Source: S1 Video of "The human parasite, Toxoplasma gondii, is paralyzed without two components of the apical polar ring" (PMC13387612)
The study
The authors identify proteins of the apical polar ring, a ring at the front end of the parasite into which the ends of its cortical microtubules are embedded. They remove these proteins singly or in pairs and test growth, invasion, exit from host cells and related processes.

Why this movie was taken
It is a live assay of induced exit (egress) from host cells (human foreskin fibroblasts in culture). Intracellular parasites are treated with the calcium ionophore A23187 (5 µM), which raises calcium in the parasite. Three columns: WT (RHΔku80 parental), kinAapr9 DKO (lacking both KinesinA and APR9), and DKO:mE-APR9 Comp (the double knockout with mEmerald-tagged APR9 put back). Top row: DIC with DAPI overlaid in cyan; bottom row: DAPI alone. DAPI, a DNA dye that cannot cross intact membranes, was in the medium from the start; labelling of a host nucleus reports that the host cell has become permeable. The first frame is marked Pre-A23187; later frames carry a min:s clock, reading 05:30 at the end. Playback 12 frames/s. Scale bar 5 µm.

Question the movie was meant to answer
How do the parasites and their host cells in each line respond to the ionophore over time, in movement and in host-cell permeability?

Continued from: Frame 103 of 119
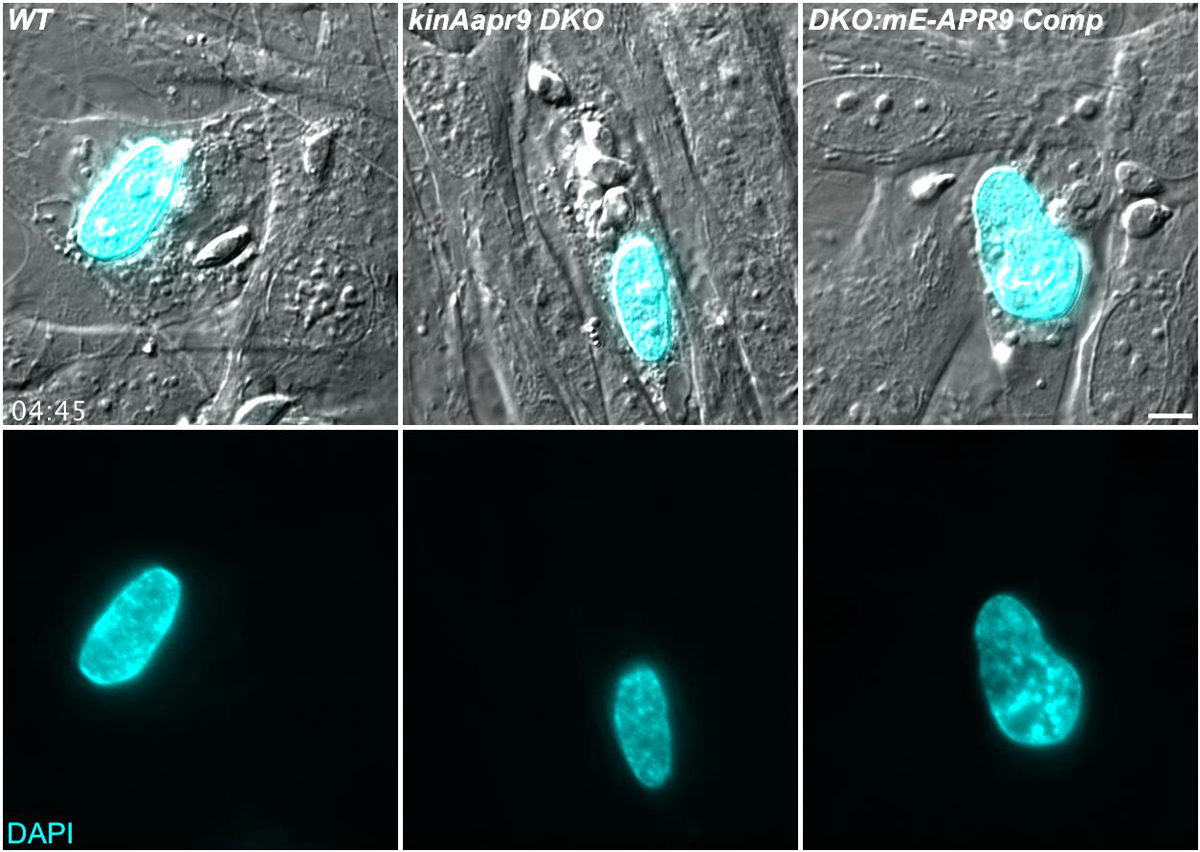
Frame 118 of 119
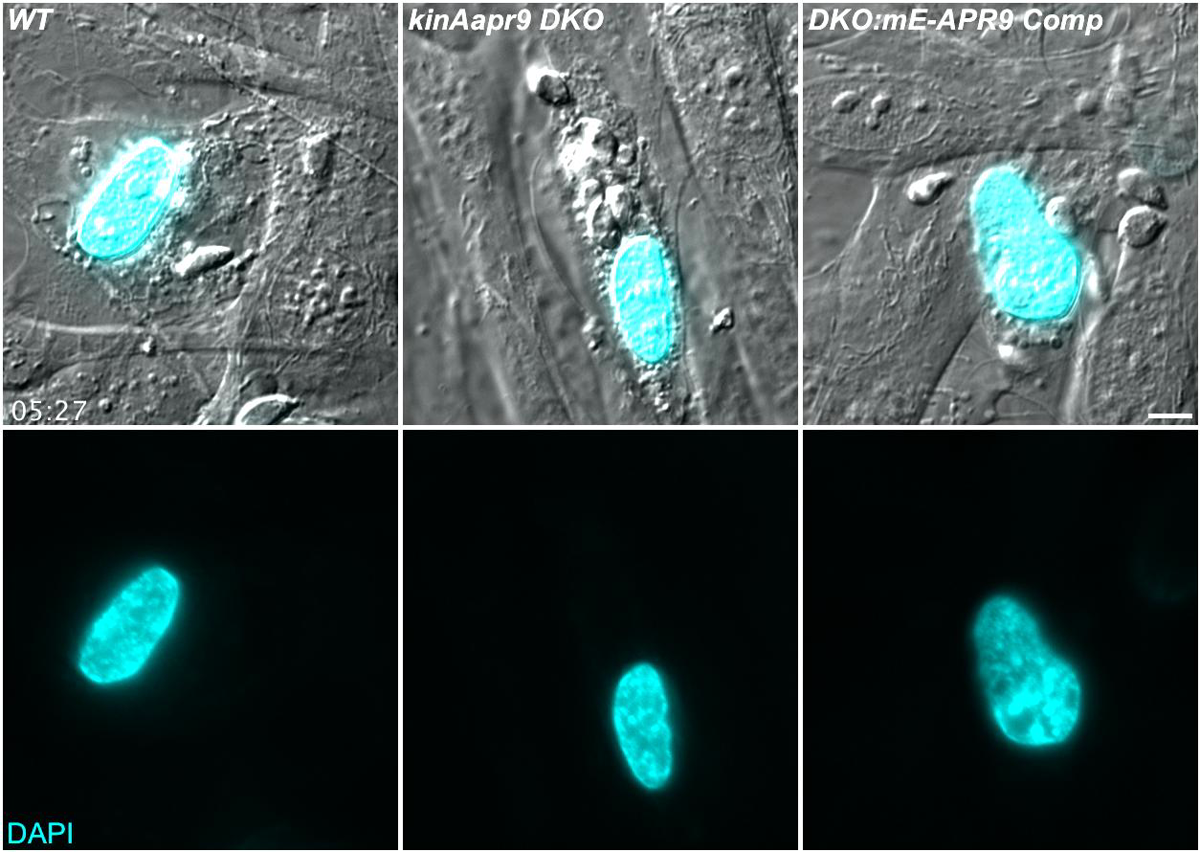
The double knockout ends the assay in the same decoupled state. More than four and a half minutes after the breach its parasites remain in their column beside a permeable host, the one at the host's edge included. Their host nucleus keeps brightening steadily and now matches the wild-type nucleus, which has levelled off, though parts of all three are near the display's limit. In this vacuole, membrane breach without group dispersal fits a defect in motility, or in converting it into travel, more than a complete block of secretion.

The elongated wild-type parasite swings further round beside its host nucleus with little travel, so its gliding bout has wound down. Complemented parasites mostly hold position, though refocusing limits that reading.

The cell that complemented parasites entered now becomes permeable itself. From about 04:50 a DAPI rim appears on its nucleus, first at the end nearest those parasites, and it brightens through 05:27 while the nucleus turns granular. That is about three minutes after the entries, so entry did not open the membrane at once. PLP1 released by these parasites is possible, since induced secretion during invasion can damage target cells (PMC4223073), but prolonged ionophore exposure could also do it; the movie does not show which.

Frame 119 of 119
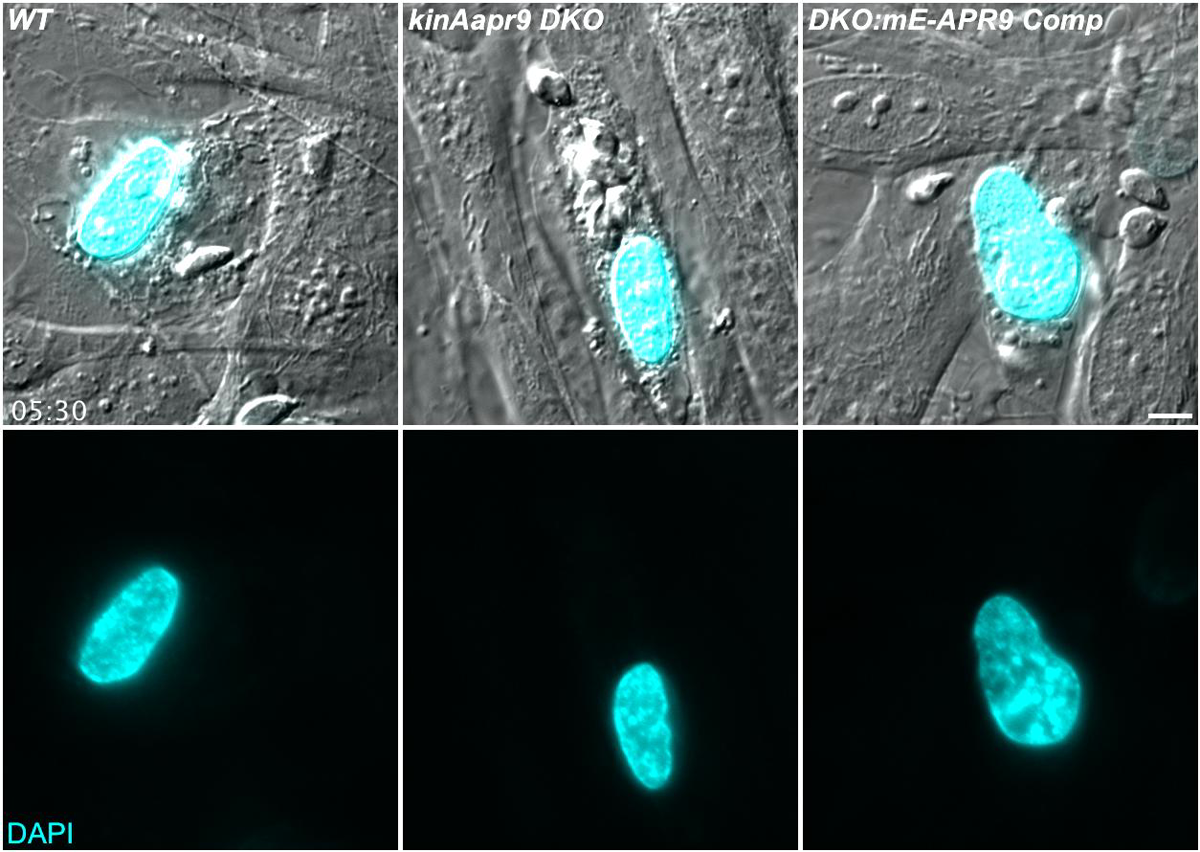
None of the three parasite populations visibly changes behaviour in these last three seconds. Wild-type parasites near the host stay put, complemented parasites keep their positions in and beside the neighbouring cell, and the double-knockout column remains beside the permeable host nucleus, with its one displaced member at the host's edge. A small refocus in the knockout and complemented panels accounts for the altered parasite outlines, so these are not movements.

The refocus sharpens the weak DAPI rim on the neighbouring nucleus, which supports a second, more recently permeabilised cell in the complemented panel, since the infected hosts' nuclei also labelled rim first. Its cause remains open.

Over the whole assay, all three infected hosts became permeable, but only wild-type and complemented parasites dispersed as a group and went on, apparently, to enter neighbouring cells; a single knockout parasite squeezed as far as its host's edge and stopped. With one vacuole per line, this suggests that parasites lacking KinesinA and APR9 can still allow or cause membrane breach yet fail to turn the calcium signal into effective exit, and that APR9 alone restores much of that response.

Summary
*Toxoplasma* tachyzoites normally leave a host cell when rising calcium triggers microneme secretion, which helps open membranes, and actomyosin motility. A23187 imposes that calcium signal, and DAPI reports loss of host-membrane integrity.

All three hosts excluded dye beforehand. Wild-type parasites loosened from 00:16 and dispersed by 00:25, as DAPI marked their host nucleus from about 00:19. Complemented parasites broke out at 00:45–00:50, again alongside host labelling, and had scattered by about 00:59. The double-knockout host was breached at almost the same time, with DAPI from 00:50–00:53, and its parasites loosened into plump, separate bodies. One squeezed out to the host's edge by about 01:24 and stopped; the rest stayed in a column until 05:30.

Wild-type parasites glided, paused and turned intermittently, with one late bout at about 04:17–04:31. One wild-type parasite (02:18–02:38) and several in the complemented panel (01:13–01:55 and 02:43–03:09) passed through a travelling constriction at a neighbouring cell, probably invading it; no knockout parasite did. DAPI rose fastest in the wild-type host and levelled off by about 04:45, while the knockout's rose more slowly at first and reached the same level by the end. Membrane breach and dispersal are therefore separable, probably because the knockout's motility is too weak or ineffective.

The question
The movie answers this clearly for these three vacuoles, but only partly for the lines, with one vacuole each. All infected hosts became permeable: wild type at about 00:19, complemented at about 00:45–00:48, knockout at about 00:50–00:53 (frames 9, 18–19 and 20–21). Wild-type and complemented parasites dispersed as their hosts were breached, and some went on to enter neighbours (frames 51–58 for wild type, 28–43 for complemented). Knockout parasites did not disperse as a group: one moved several micrometres to the host's edge (frames 20–32), and the others stayed beside a labelled nucleus in frames 28, 73, 103 and 119. A second knockout vacuole, in the paper's S4 movie, also stays clustered for six and a half minutes while bright actin foci form and its host turns granular. Restoring APR9 without KinesinA returned dispersal and probable invasion, though later than in wild type. The movie does not show whether the knockout's breach came from secretion. In other work, A23187 permeabilised hosts of immobilised parasites only when PLP1 was present (PMC4223073), which makes secretion likely. Nor does it show whether knockout parasites cannot generate force or cannot use it to travel.

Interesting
1. All three infected hosts' nuclei labelled first on the side facing the parasites (about 00:19, 00:48 and 00:53). Dye probably enters through a breach near the vacuole. Confidence is moderate, since focus or nuclear tilt could contribute. Faster imaging with a host plasma-membrane marker and PLP1-deficient parasites would test it.

2. One knockout parasite squeezed through a narrow opening to the host's edge, then stopped. Either some motility survives or the contracting host pushed it out. I am fairly sure of the constriction, and unsure of the force behind it. Blocking parasite actin in knockout vacuoles, and motility assays on freed parasites, would separate these. Knockout parasites also show no clear nuclear DAPI, only a faint haze late on, so their own membranes are probably intact; whether the vacuole membrane has opened is unknown. A vacuole-targeted fluorescent protein would show it.

3. The cell that complemented parasites had apparently entered became permeable from about 04:50, some three minutes later. Secreted PLP1 or prolonged ionophore exposure could be responsible. I am fairly confident of the nucleus, not the cause; a wild-type parasite's entry was not followed by labelling of the nearest nucleus. Uninfected A23187-treated cultures, and neighbours with and without invading parasites, should be compared.

